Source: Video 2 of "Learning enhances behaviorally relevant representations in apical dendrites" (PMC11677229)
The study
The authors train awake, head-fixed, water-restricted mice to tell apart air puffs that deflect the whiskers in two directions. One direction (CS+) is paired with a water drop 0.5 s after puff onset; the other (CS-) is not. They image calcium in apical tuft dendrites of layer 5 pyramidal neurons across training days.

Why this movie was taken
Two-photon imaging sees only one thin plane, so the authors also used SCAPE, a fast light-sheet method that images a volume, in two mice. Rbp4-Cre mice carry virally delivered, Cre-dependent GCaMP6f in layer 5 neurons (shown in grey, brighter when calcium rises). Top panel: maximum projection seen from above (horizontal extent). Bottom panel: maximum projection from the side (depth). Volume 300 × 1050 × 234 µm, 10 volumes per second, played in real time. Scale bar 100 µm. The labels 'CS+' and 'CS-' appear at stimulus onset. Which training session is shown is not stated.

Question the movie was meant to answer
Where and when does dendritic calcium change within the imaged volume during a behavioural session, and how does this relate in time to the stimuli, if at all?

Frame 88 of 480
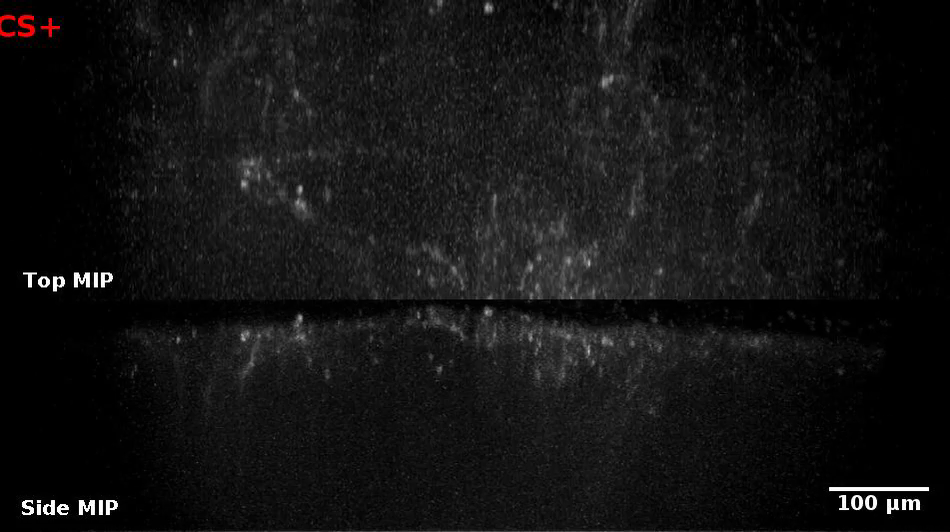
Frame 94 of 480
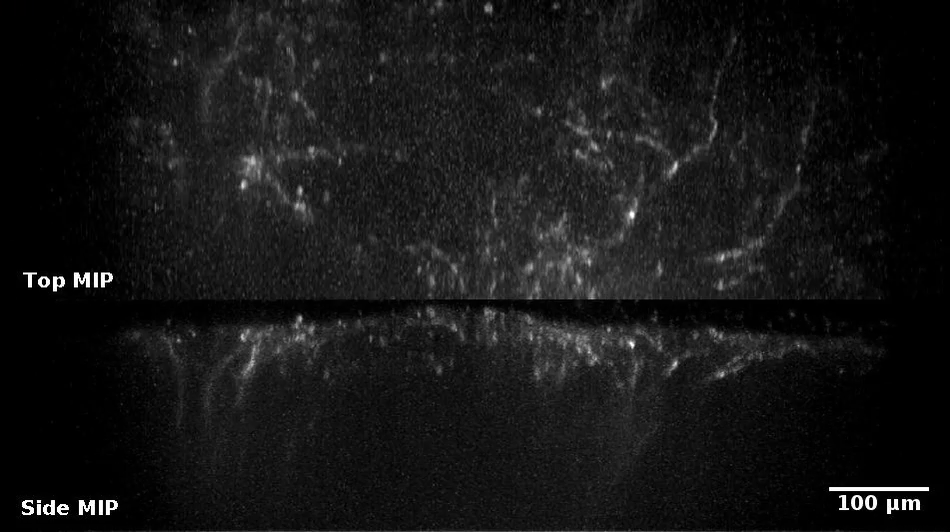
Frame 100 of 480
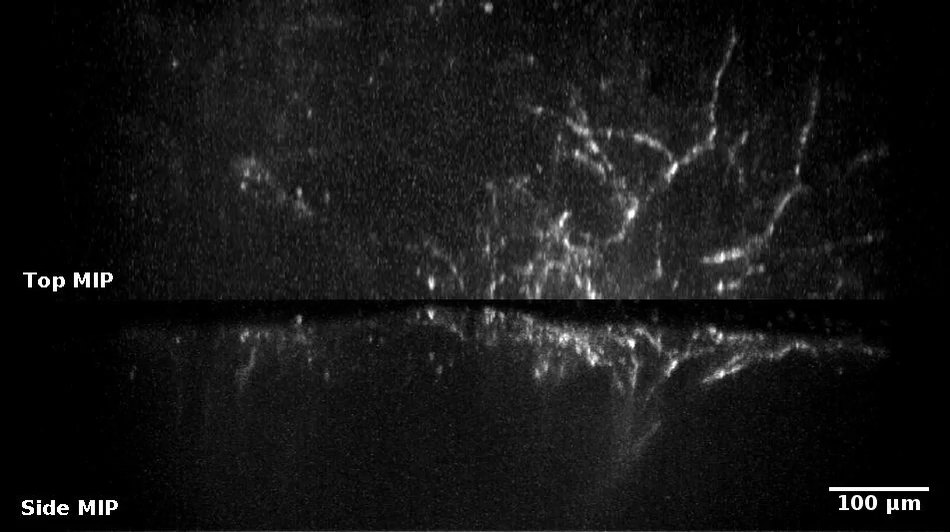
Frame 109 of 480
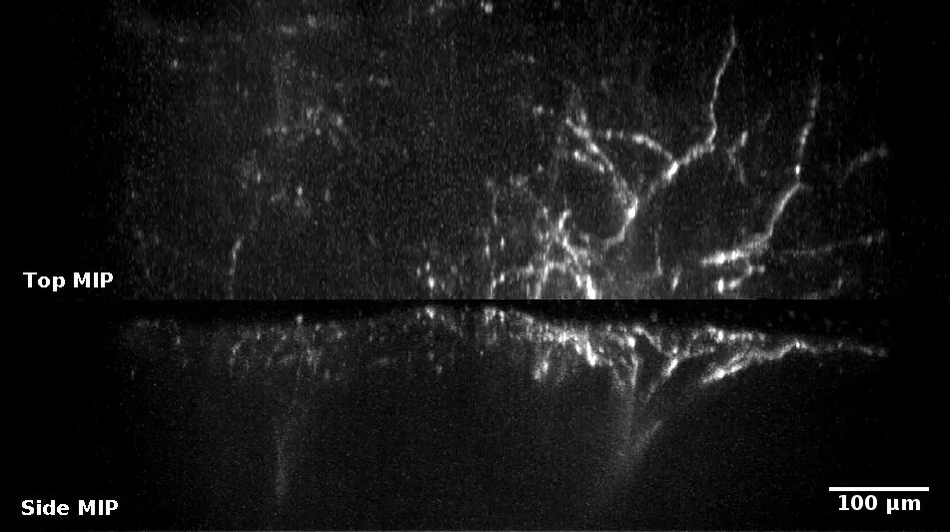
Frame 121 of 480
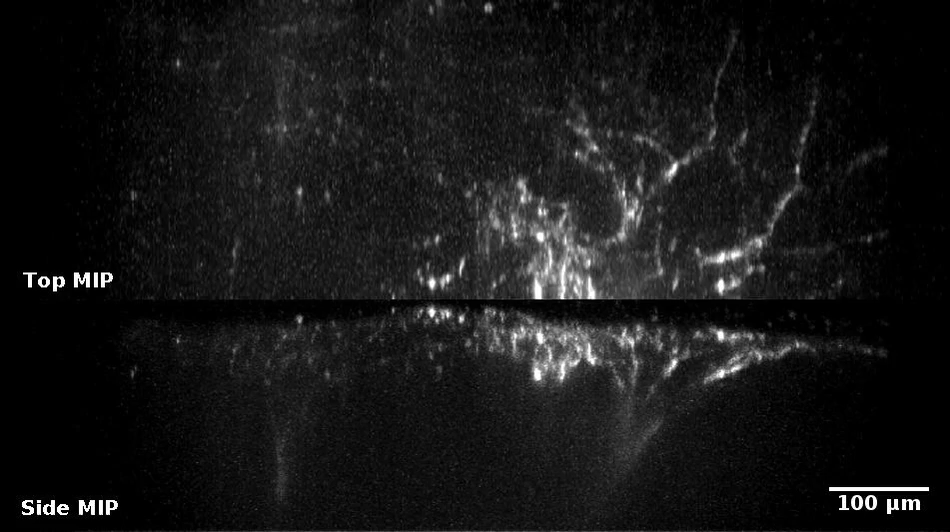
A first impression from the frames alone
Two apparent activity regimes: widespread dim recruitment, or one intensely bright arbor against dark surroundings. Seen: at frames 88, 151, 280 and 314-331 many fine branches and the diffuse haze brighten weakly over much of the volume. At frames 127-142, 409 and 433-450 one or a few arbors become very bright while tissue away from them is dim. Inference: these may be different circuit states. Shared input or single back-propagating spikes could produce the first. Strong bursting in a few cells, with neighbours silent or suppressed by dendrite-targeting interneurons, could produce the second. Established: somatostatin (Martinotti) cells are recruited by layer 5 bursting and inhibit neighbouring tufts. The dark surroundings could also be simple absence of activity.

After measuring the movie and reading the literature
Widespread stimulus volleys versus lone bright dendritic trees
After each of two whisker puffs many dendrites in the imaged volume brightened together for about a second, while at other times one or a few trees lit up with little else; the tissue around them never fell below its quiet level, although a weak or masked silencing of neighbours cannot be ruled out.

The first reader saw two ways in which layer 5 tufts light up: weakly and everywhere, or as one brilliant arbor in the dark. The contrast is real, but the evidence does not make it two regimes. The decisive tests, silencing somatostatin cells and recording many trials, cannot be run on this movie.

The file holds 160 distinct volumes, probably two 8 s clips joined at frame 241, so there is one trial per stimulus.

Haze and active area rise about 0.3 s after 2 of 2 puffs. At frame 322 haze is up 44% and the brightest 2% of pixels carry 13% of the rise; at frame 439 haze is up 9% and they carry 31%. Spread and concentration do change.

Three facts count against a dichotomy. Frame 280, listed as widespread, is quiet. Frames 94-121 are at once widespread and as intense as the lone arbors. Bright area tracks active area in both clips. A mixture model prefers two groups beyond smooth surrogates, but one group is simply the epoch after the stimulus. The economical reading is a stimulus volley plus tuft-wide events that cells produce at their own times. The paper's traces and averages show both, as does earlier work from the lab.

The inhibitory idea predicts that neighbours dip below rest. In 3 of 3 bright episodes they are 5-8% above the clip's quiet level, with 0 of 374 blocks more than 2 SD below it. A 5% dimming of quiet tissue would register, but suppression riding on raised haze could be hidden. A local test is mixed: 4 of 6 testable non-stimulus arbor peaks coincide with a relative dip, two at or below the null's 5th percentile, both with neighbouring windows contaminated by other activity; two peaks go up. In Video 1, 0 of 3 exceed the null. Visible suppression is therefore unsupported, not disproved, and inhibition of already silent cells would be invisible to calcium imaging.

Scatter is unlikely: after CS+ haze precedes the bright arbors (1 trial), and it stays low at frame 439. A steady bright spot argues against illumination changes within the first clip.

Video 1 repeats the volley after 2 of 2 stimuli, with bright arbors rising along with it. In what I read, the source paper compares neither haze with arbors nor surround with baseline, and neuropil was excluded. Its population averages show little response to intertrial whisking or licking, but neither is recorded here. The cause of each lone event remains untested.

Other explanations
1. Martinotti/somatostatin suppression of neighbouring tufts (about 10% as a visible effect). For: the circuit is established. Surround haze bottoms at 21.4 near frame 139 while an arbor is bright and recovers to 24.9 at 151 as it fades. The local dip test is negative in 4 of 6 non-stimulus peaks, 2 at or below the 5th percentile. The surround falls 2.8% from 415-424 to 433-450. Against: both strong dips have contaminated flanks (frame 49's later flank reaches the CS+ response; frame 136 lies between the CS+ volley and the rise at 151). 2 of 6 peaks go up (+5.0, +7.5%), and 0 of 3 in Video 1 exceed the null. The 2.8% fall lies within the interquartile range for that clip and is nearly flat with distance. The surround is never below quiet level. A small suppression riding on 5-8% raised haze would be masked.

2. Two discrete circuit states (about 5%). For: two components beat one in 2 of 2 clips. Against: each split is one stimulus epoch, frames 94-121 are both widespread and intense, and trajectories pass between the corners.

3. Display or scatter (about 5%). For: some pixels saturate; the probable splice shifts haze by about 10%. Against: after CS+ haze rises (73-76) before the bright arbors (94), and at 439 haze is only +9% with a very bright arbor. The steadiest bright spot is 134, 136 and 134 at frames 1-60, 94-121 and 180-238. After CS- haze and a bright arbor rise nearly together, so the order argument rests on 1 trial.

4. Single back-propagating spikes for dim, bursts for bright: untestable here.

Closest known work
Nearest, opened in part: PMC7001879. Same lab, barrel cortex L5 tufts; field-averaged early peak plus a reward-timed second peak, and tuft-wide events in individual arbors. Different: planar imaging, another task; the passages read make no haze-versus-arbor comparison.

PMC11677229 (source, opened): same data type; stimulus-locked population response and asynchronous single-tuft events.

PMC6974354 (passages): V1 L5 tuft signals mostly global; about 40% of somatic events attenuate before the tuft, likely low-frequency back-propagating spikes. Within-neuron only.

PMC5300109 (passages): slice evidence that L5 Martinotti cells give frequency-dependent disynaptic inhibition to neighbouring thick-tufted cells. Supports the circuit, not its visibility here.

PMC6422636 (abstract opening only, not opened).

Left as new: only the volume-wide comparison of haze share with arbor share and a surround-baseline check, from two trials.

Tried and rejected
First factorisation failed on a library argument and was rerun.

The whole-file baseline was replaced by clip baselines after the step at 241 was found.

The surround mask in a check kept only 1,528 px; a check replaced it.

Mixture models favour two or more components, but the two-component split is one stimulus epoch per clip, so not taken as states.

The 2.8% surround fall was rejected as suppression; its null includes stimulus transients and is wide.

The local dip test, added at the check, is mixed and weak: flanks 0.8 s either side often overlap other events, and one clip holds few peaks.

